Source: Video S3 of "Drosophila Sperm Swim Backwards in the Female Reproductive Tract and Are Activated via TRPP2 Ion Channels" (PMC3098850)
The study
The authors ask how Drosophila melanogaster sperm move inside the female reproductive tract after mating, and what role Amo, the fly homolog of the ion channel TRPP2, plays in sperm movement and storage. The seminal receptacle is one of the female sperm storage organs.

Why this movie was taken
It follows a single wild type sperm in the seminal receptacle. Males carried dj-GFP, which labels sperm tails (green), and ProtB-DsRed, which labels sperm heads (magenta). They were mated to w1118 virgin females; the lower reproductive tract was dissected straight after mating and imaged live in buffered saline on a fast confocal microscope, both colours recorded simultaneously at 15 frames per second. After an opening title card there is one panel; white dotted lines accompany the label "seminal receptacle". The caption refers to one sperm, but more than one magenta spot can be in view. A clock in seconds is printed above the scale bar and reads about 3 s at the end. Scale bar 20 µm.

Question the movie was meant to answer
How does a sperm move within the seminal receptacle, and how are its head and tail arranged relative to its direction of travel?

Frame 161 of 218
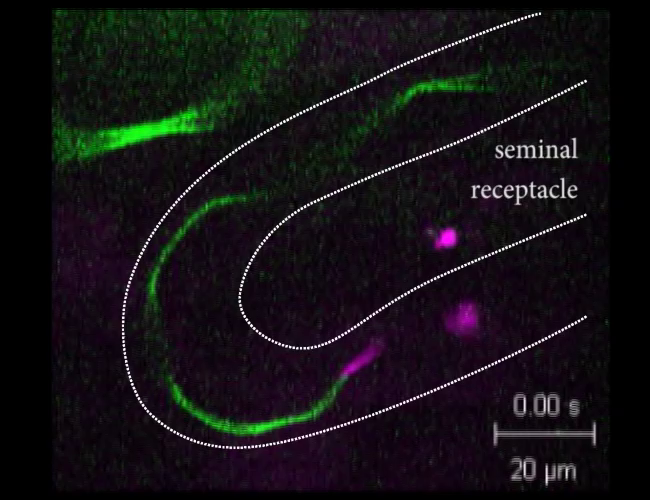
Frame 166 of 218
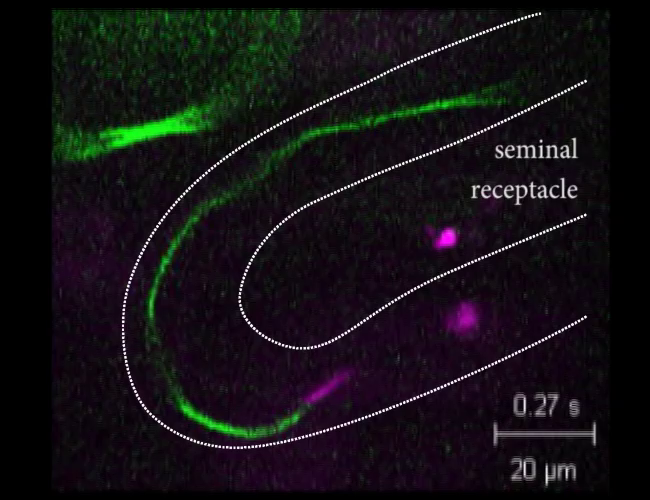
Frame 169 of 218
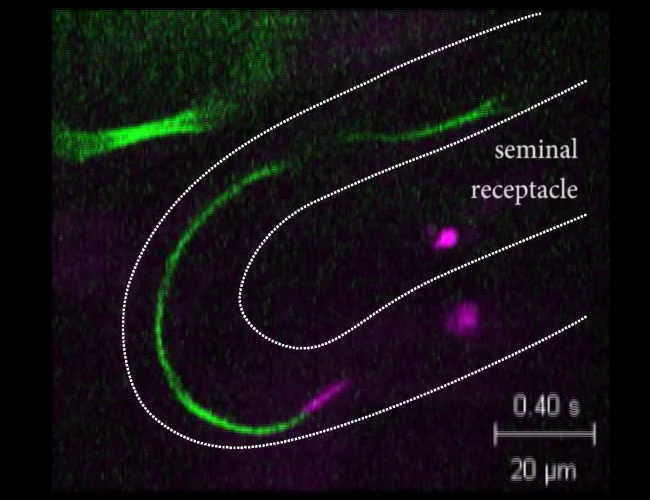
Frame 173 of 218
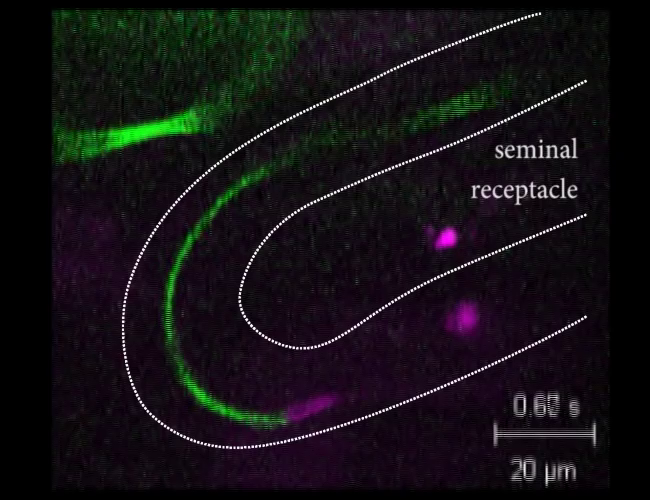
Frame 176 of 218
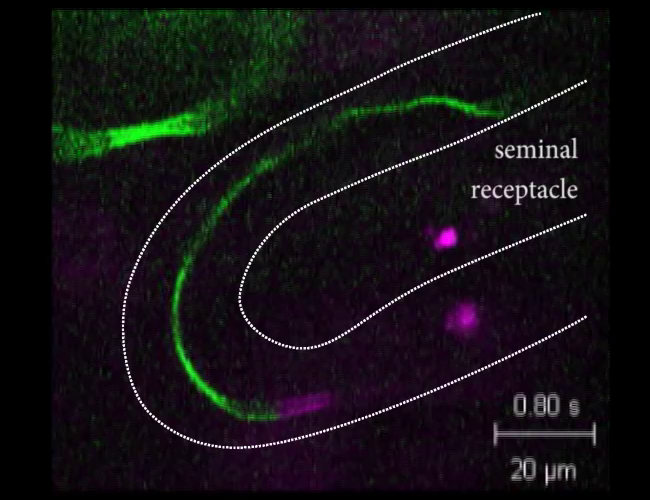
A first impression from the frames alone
Tail loop lifts off the outer wall as the head stalls, as if slack is taken up before the fast run. Seen: at 0-0.27 s the tail hugs the outer side of the hairpin, roughly 6 µm from the outlined wall at the apex. Between about 0.4 and 0.8 s it moves inward to about 10 µm and stays there; the lower part of the loop lifts too. Much of this shift falls when the head barely advances (0.27-0.47 and around 0.7 s), before the sustained acceleration. Established mechanics: a filament pulled around a bend tightens toward the inner side, while a slack or compressed one bows outward. Inference: tail farther along kept advancing while the head held still, taking up slack and then drawing the head along under more tension. This would separate head pauses from flagellar pauses and test towing without needing wave direction. The notes do not describe this shift. A sideways beat or a change of depth is the main alternative.

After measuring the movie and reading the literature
Fly sperm tail tightens while its head lags
In the one fly sperm filmed rounding a hairpin in the female's storage tube, the tail loop moved inward by about 5 micrometres and stayed there while the head slowed to about a third of its speed, as if slack were being taken up; what pulled, and whether it pulled the head, was not tested.

This is one event in one wild type sperm (1 of 1). No other opened movie can test it (0 of 3), and the decisive test, following marks on the tail, could not be done: tail brightness failed as a mark even when the sperm was clearly moving.

Fly sperm travel tail first. Here one sperm backs around a hairpin of the seminal receptacle, head last. The first reader noticed the tail loop leaving the outer side of the bend while the head hesitates.

The shift is there. At the apex the tail lies 4-6 µm from the drawn outer line until 0.27 s, moves inward over half a second and stays about 10 µm away until the head passes. The line is hand drawn, so I also measured from a fixed magenta spot: 58.7 µm becomes 53.5 µm and holds for almost a second. Fixed spots barely move.

The head slows from 30 to 9 µm/s between 0.27 and 0.80 s, then recovers to 27-29. The useful comparison is with the length of visible tail between the head and fixed lines beyond the bend. During the lag this path loses about 17 µm while the head advances 5.8 µm. In the other four intervals the two differ by less than 4 µm, and the result does not depend on tracing settings.

For a tail of fixed length lying mostly in the plane, slack was taken up as distal tail moved out of the bend. That is the best reading of the geometry. It was not perfectly steady: the far gates slow within the lag, and with midline head position the mismatch keeps growing afterwards. That the tail became taut and towed the head is untested; self-bending or flow would look the same. The head was nearest the drawn wall during the lag, so drag is one possible cause. The fast run comes about a second later, too late for a direct trigger.

Two rivals remain. The paper's beat frequency, about 15 Hz, equals the frame rate, so aliasing could hide a beat; the one-signed shift that holds for a second argues against it. Tilt is opposed by improving focus at the apex, but depth was not recorded.

The paper reports tail-first travel, beat frequency and head speed; Figure 3C appears to start after the shift. Nothing equivalent was found, but a likely relevant study was not available. It is a sound single observation and a testable hint.

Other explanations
1. Sideways beat, including aliasing: about 15%. For: the paper gives about 15 Hz for wild type sperm from the uterus (Figure 4A), equal to the 15 frames per second, so a beat could look frozen or drift slowly; the far arm swings by about 10 µm around the onset. Against: the shift has one sign over much of the bend (100-220 degrees), and the apex then holds within about 0.5 µm for almost 1 s while the far arm swings back.

2. Out-of-plane tilt: about 12%. For: the head blurs at 0.6-0.85 s. Against: parts of the apex region are dim at 0-0.27 s and bright later, so the tail came into plane, which would lengthen the projection; the shift begins while the head is sharp.

3. Active reshaping or flow: the tail curves itself inward and the head lag is the consequence. This shares the slack kinematics and differs only in cause; about 25% as the cause. Not separable here.

4. Receptacle contraction or stage drift: about 4%. Circular muscle exists; fixed spots do not move, but the outer wall is not visible.

5. Tracing or display artefact: about 4%. Twelve settings agree; blended frames give brief double lines only.

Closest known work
Nearest opened: PMC3098850 (source). Same: the same sperm moving tail first in the receptacle. Left as new: the inward shift of the loop, and the mismatch between head advance and path length in this one sperm.
PMC10847118 (opened at passages): receptacle anatomy, circular muscle, sperm close to the intima; no live tail kinematics.
PMC10786823 (opened at passages): WDY mutants beat slower and do not propel themselves; no slack analysis in the passages seen.
PMC5765343 (opened at passages): sheepish, sperm storage and motion after transfer; no in-organ tail tracing in the passages seen.
PMC4876399 (abstract only): bull sperm follow corners and walls in microchannels; different sperm and no tail tightening.
Yang and Lu, 2011, on fly sperm motility in the tract is recalled from memory only and was not found in the open index; it may already cover this.

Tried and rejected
Brightness as tail marks: failed its positive control, uninformative. Drift: rejected. Tracing settings: 12 variants agree. Far-arm storage: not seen up to x=420, not visible beyond. Beat: the apex does not swing back for almost 1 s, but 15 Hz aliasing at 15 frames per second remains. Depth: focus evidence goes against tilt, not excluded. Repeat in S4: tail not continuous; S1 and S6 crowded. First script failed on a missing module. Searches gave no match.

